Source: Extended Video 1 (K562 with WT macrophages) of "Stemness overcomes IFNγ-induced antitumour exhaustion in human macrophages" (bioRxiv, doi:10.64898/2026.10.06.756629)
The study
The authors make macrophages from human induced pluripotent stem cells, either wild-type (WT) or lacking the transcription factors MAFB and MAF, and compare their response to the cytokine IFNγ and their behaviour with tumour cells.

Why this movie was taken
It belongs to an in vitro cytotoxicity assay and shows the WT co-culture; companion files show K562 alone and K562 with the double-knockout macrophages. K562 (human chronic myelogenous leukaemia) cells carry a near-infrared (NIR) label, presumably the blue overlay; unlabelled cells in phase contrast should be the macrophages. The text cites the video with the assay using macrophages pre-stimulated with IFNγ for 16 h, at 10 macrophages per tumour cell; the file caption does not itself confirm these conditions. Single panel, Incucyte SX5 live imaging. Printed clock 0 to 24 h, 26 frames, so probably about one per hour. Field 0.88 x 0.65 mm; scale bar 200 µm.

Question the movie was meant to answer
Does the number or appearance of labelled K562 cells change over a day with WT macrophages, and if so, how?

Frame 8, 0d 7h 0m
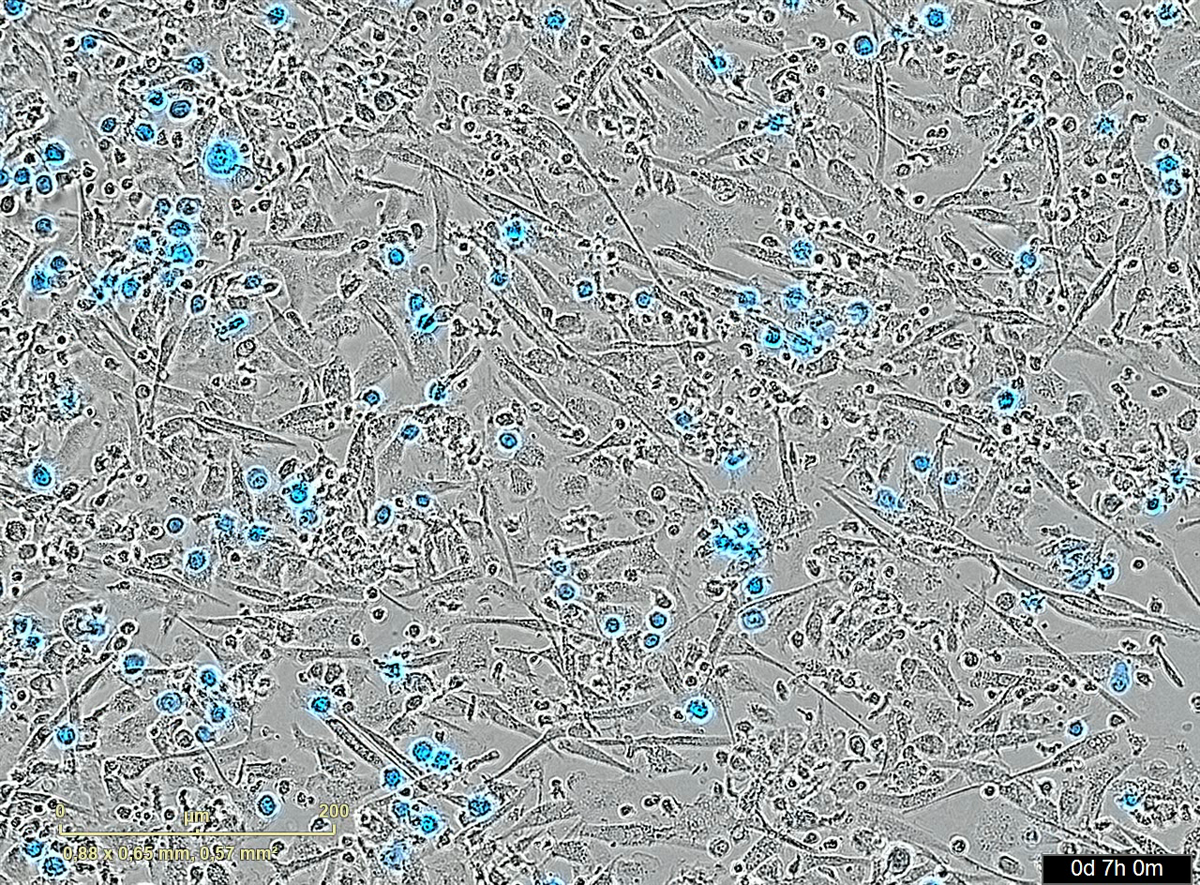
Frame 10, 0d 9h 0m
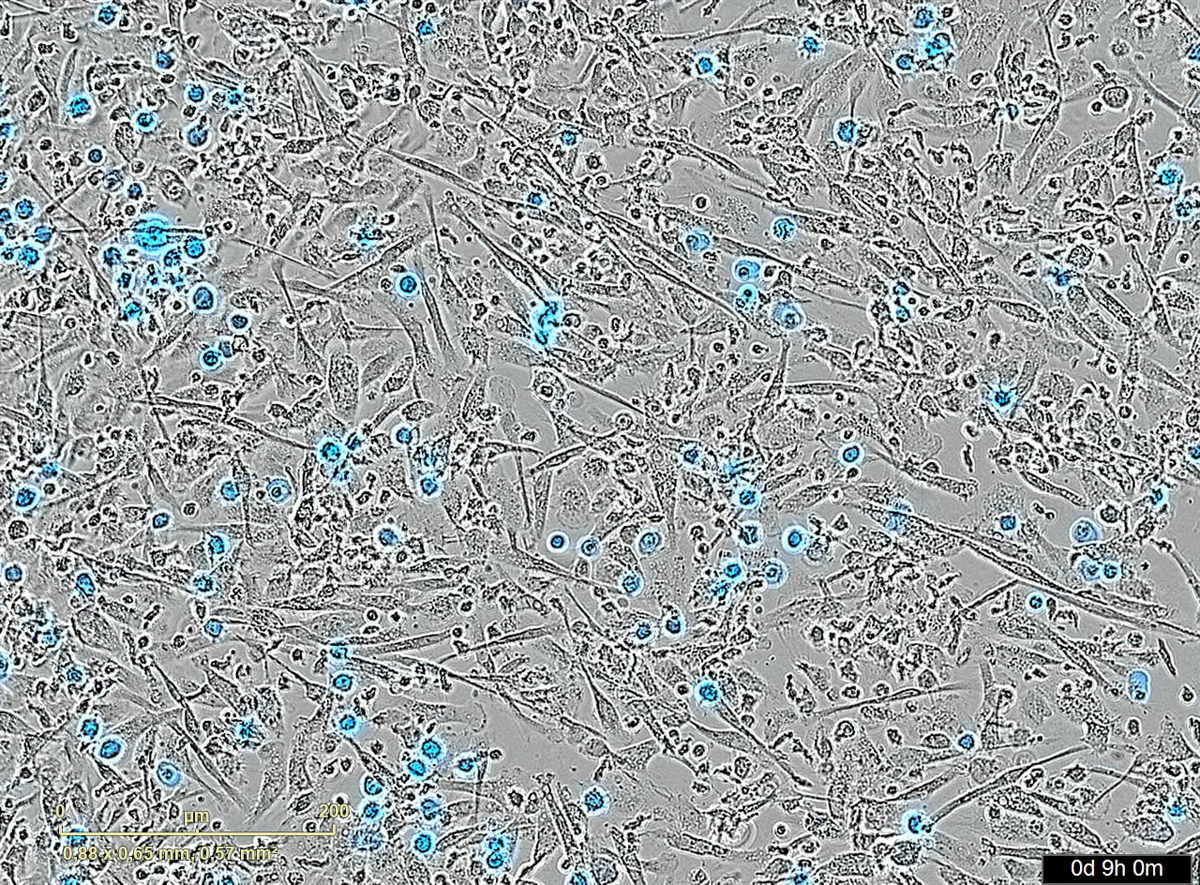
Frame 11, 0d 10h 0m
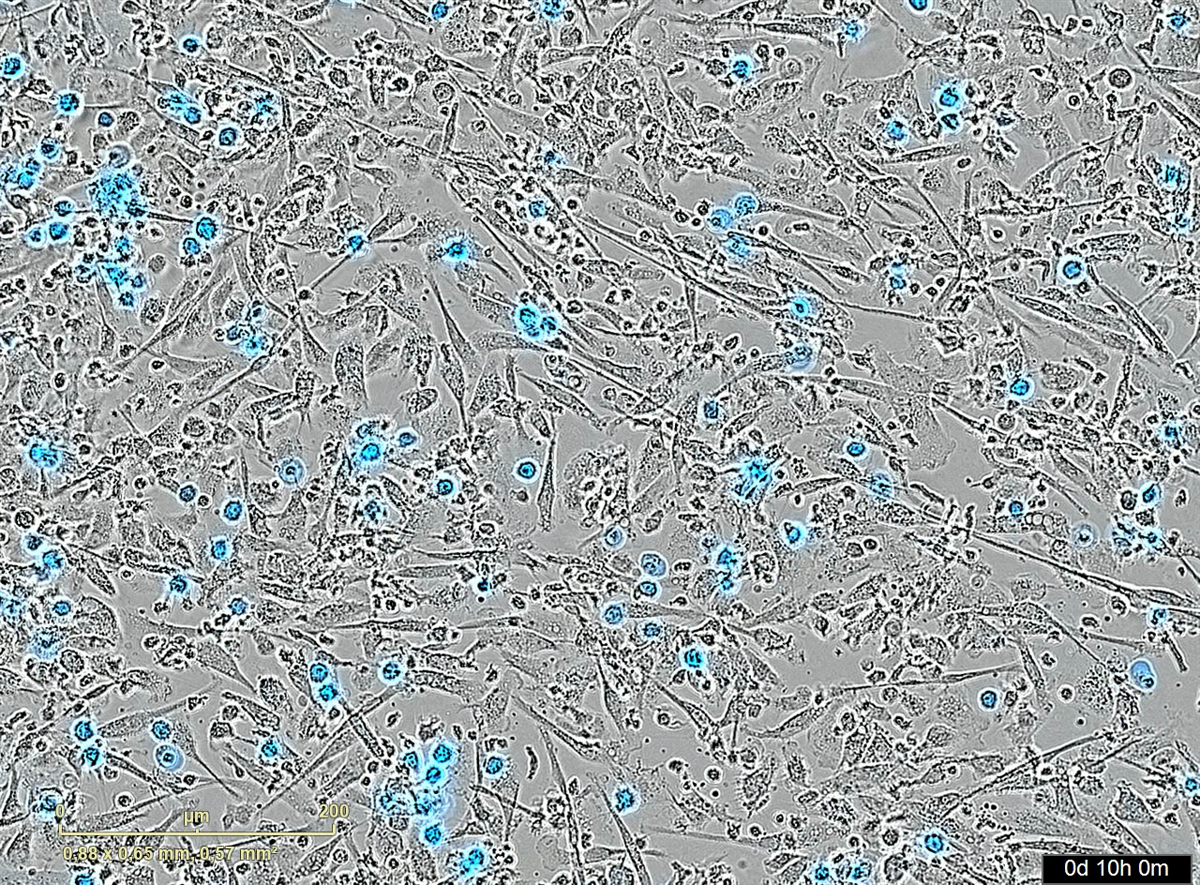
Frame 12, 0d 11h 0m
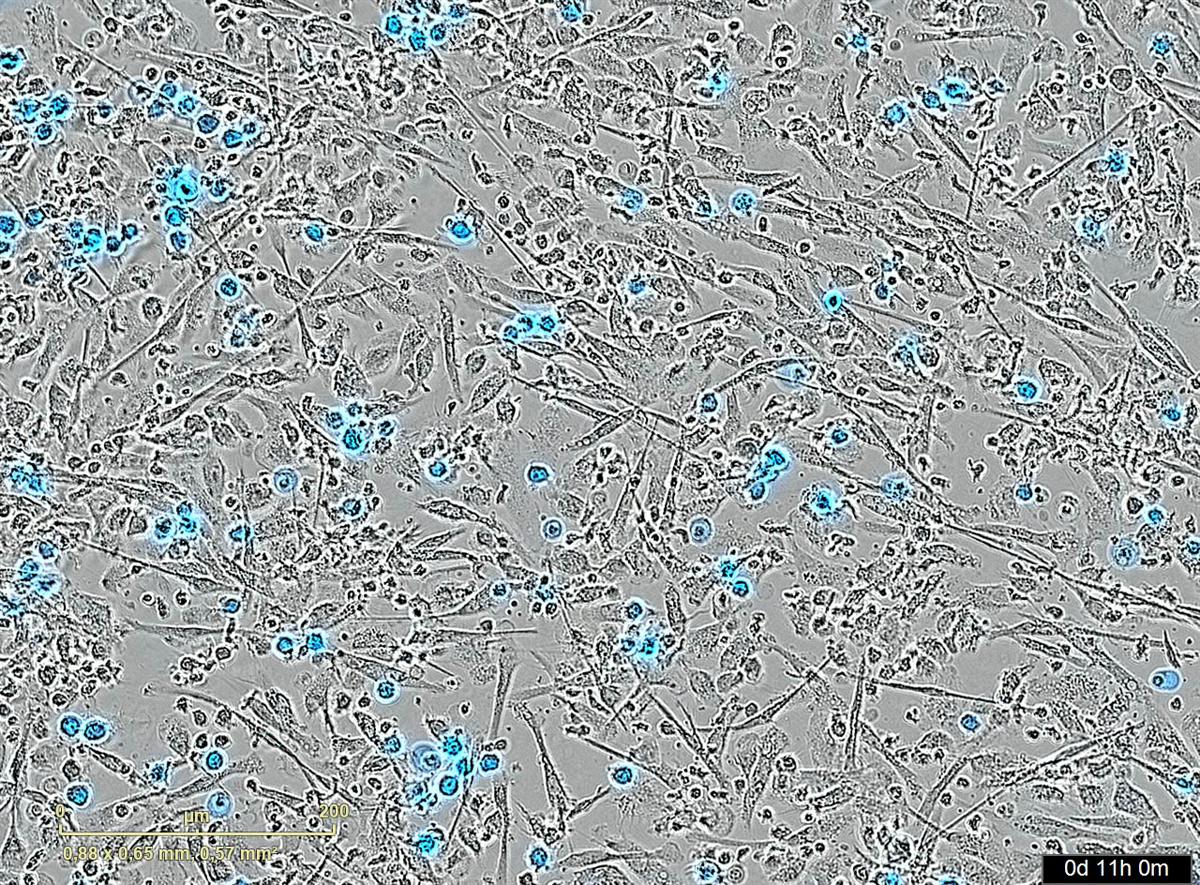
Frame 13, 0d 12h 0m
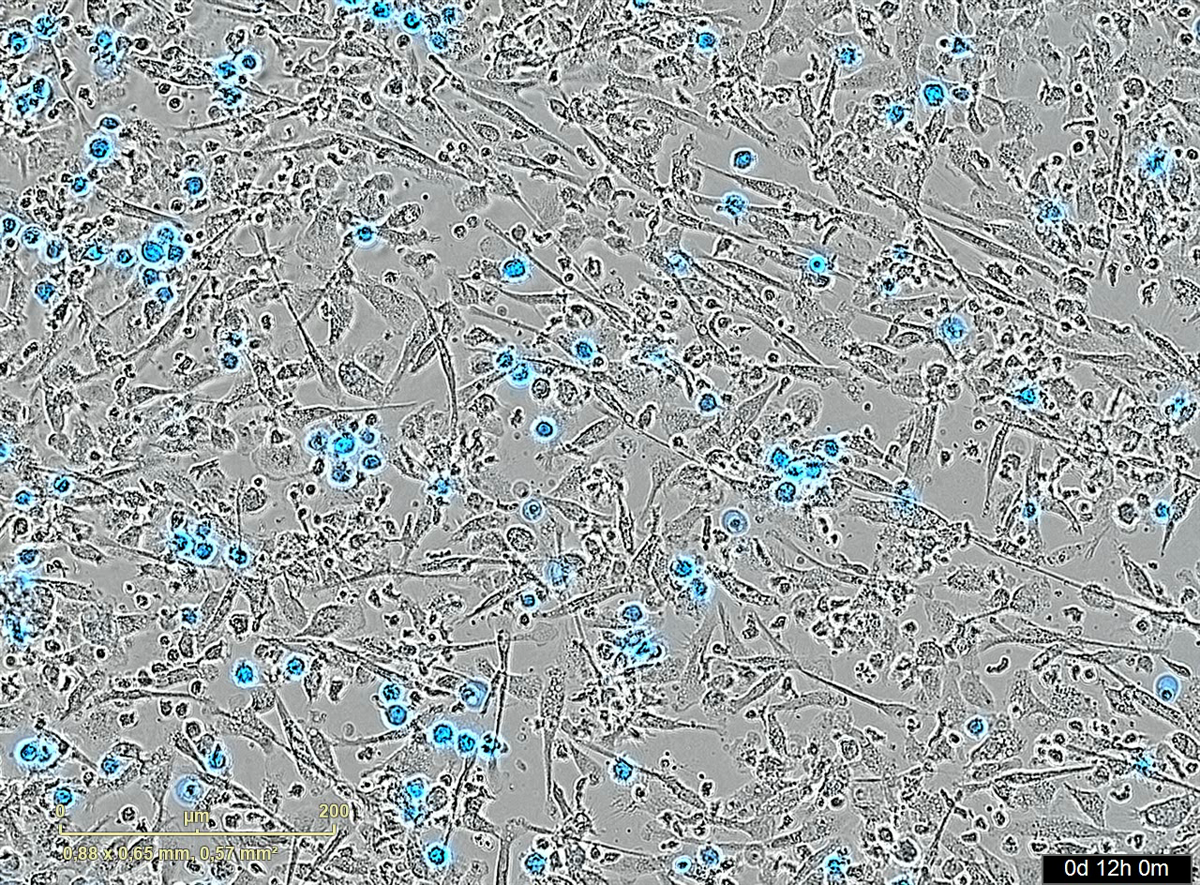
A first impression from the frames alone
WT macrophages may launch a brief killing wave that stops, at about the time the double-knockout field collapses. Frames: the clearest pale, swollen K562 cells appear from about 7 h. About eight are visible at 11 h, and one ruptures between 13 and 14 h. Later frames show mostly isolated faint remnants or smears, while strongly labelled cells persist. From the earlier companion comparison: most loss with double-knockout macrophages falls between 10 and 16 h, with the same swollen form. Inference: both genotypes may begin the same delayed killing programme, with WT macrophages ending it or a sensitive K562 subset being used up. That differs from WT macrophages simply never killing. Onset many hours after contact fits a mediator or death programme that must build up. The decline in new pale cells is an impression, not a full count.

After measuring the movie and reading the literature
Wild-type macrophages make some tumour cells swell
In one field with ordinary human macrophages, about 16 of roughly 105 leukaemia cells swelled into pale balloons 6-14 hours into the movie, the hours when most tumour cells did so with knockout macrophages; later swelling is rarer by eye, but it does not stop.

The reader's wave has a firm beginning and an uncertain end. A classifier trained only on the knockout movie marks 34 balloon detections in WT frames 7-15 and 32 in frames 16-25 at its loosest cut-off, 17 against 10 at its strictest. So the evidence does not show that swelling stops.

The pale cells themselves are real. Some labelled K562 cells with WT macrophages lose their dark, compact look and become smooth balloons with a small core, label filling the balloon. Scored by eye on thumbnails shuffled in time, there are 58 sightings: one in the first six frames, a maximum of eight at 11 h, none to three per frame from 15 h. The classifier finds none in frames 1-6 at any cut-off. With MAF/MAFB double-knockout macrophages the same form peaks at 8-11 h and is far commoner. In K562 alone the classifier finds 0 of 946; my eye check there, 0 of 162, covered a narrower range.

Counted as new events, WT has 1, 17 and 12 starts in frames 1-6, 7-15 and 16-25. After a filmstrip check that was not blind these are 1, 16 and 4-7. The fall ranges from p=0.27 to p=0.009 with strictness. Two cells swollen for about eight frames inflate the wave, and unmistakable new balloons appear as late as 21 h.

Nor do balloons explain tumour cell number. Detected WT cells go from 110 to 97 while K562 alone goes from 73 to 147; the growth shortfall is already present at 0-6 h, before swelling, and remains at 14-24 h. Slower division, quiet uptake or hidden cells could contribute.

The best reading is a weak version of the knockout's delayed killing. The shared form and hours are seen, in one field each. That the cells die, that one mechanism serves both genotypes, and which mediator acts are untested; the knockout's over 20-fold higher TNF and greater ROS are only compatible.

The paper reports no early WT effect: Fig. 5b shows WT beside K562 alone to 24 h, and the text mentions only a marginal effect at 48 h. Net counts could hide a minority loss, but this field also falls below the plotted averages and may be atypical. Extended Data Fig. 6 and Table 1 add no K562 death time course. Macrophage-driven swelling death after hours is known in glioma; what remains new is the timing match across genotypes. Replicate WT wells with a death dye, and fresh K562 added at 16 h, would decide.

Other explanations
(1) After the delay, WT swelling continues at a low, roughly steady rate. For: classifier 34 v 32 detections at 0.3; p=0.27 unaudited; balloons up to 21 h. Against: audited eye counts 16 v 4-7. About 40%.
(2) A sensitive K562 subset is used up. For: a minority respond, early by eye. Against: late balloons; no test possible. About 20%.
(3) WT macrophages actively switch killing off. For: the audited fall. Against: the classifier result, and the growth deficit relative to K562 alone persists: slope differences about 0.048/h (0-6 h), 0.043/h (6-14 h), 0.030/h (14-24 h) from a check. That deficit also precedes the balloons. About 15%.
(4) A mediator that decays or is consumed. Not testable here. About 15%.
(5) Imaging artefact, or a handling insult needing macrophages. Balloons beside normal cells that last for hours argue against focus or scaling; the insult cannot be excluded. About 10%.

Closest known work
PMC2645013 (opened at passages) is the nearest: macrophages kill membrane-M-CSF glioma cells by a caspase-independent swelling death (paraptosis) involving ROS, with swelling hours before lysis. Same: macrophage-driven swelling and delay. Differs: rat glioma made to express M-CSF, no MAF/MAFB comparison. Left as new: the hour-by-hour match of K562 swelling between WT and MAF-DKO human macrophages, in one field each.
Abstract only: PMC5682879, swelling and lysis separable in pyroptosis of mouse macrophages; PMC4449231, nitric-oxide killing of L929 by mouse macrophages; PMC7386628, delayed-onset multiple-hit killing by T cells. PMC2010973 (title and OCR references only): human monocytes release an anti-tumour cytotoxin.

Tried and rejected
'The wave stops' was rejected as shown: the classifier gives 34 v 32, 20 v 14 or 17 v 10 detections by cut-off. The first K562-alone check was unequal to the WT scoring and was replaced by 0 of 946 at the same limit. A simple smooth-lobe detector gave similar counts in WT and K562 alone because glow passes it. Total blue area and signal were too affected by background and halo. The first candidate gallery missed visible pale cells, so a wider one was added. Bright condensed cells were largely one recurring object. Faint granular smears were scored apart; in the first gallery 13 of 14 come from 10 h onwards and could be engulfed or released label. Explaining the low WT count by balloons was rejected, since the deficit starts before them. Two late display attempts returned no pictures.

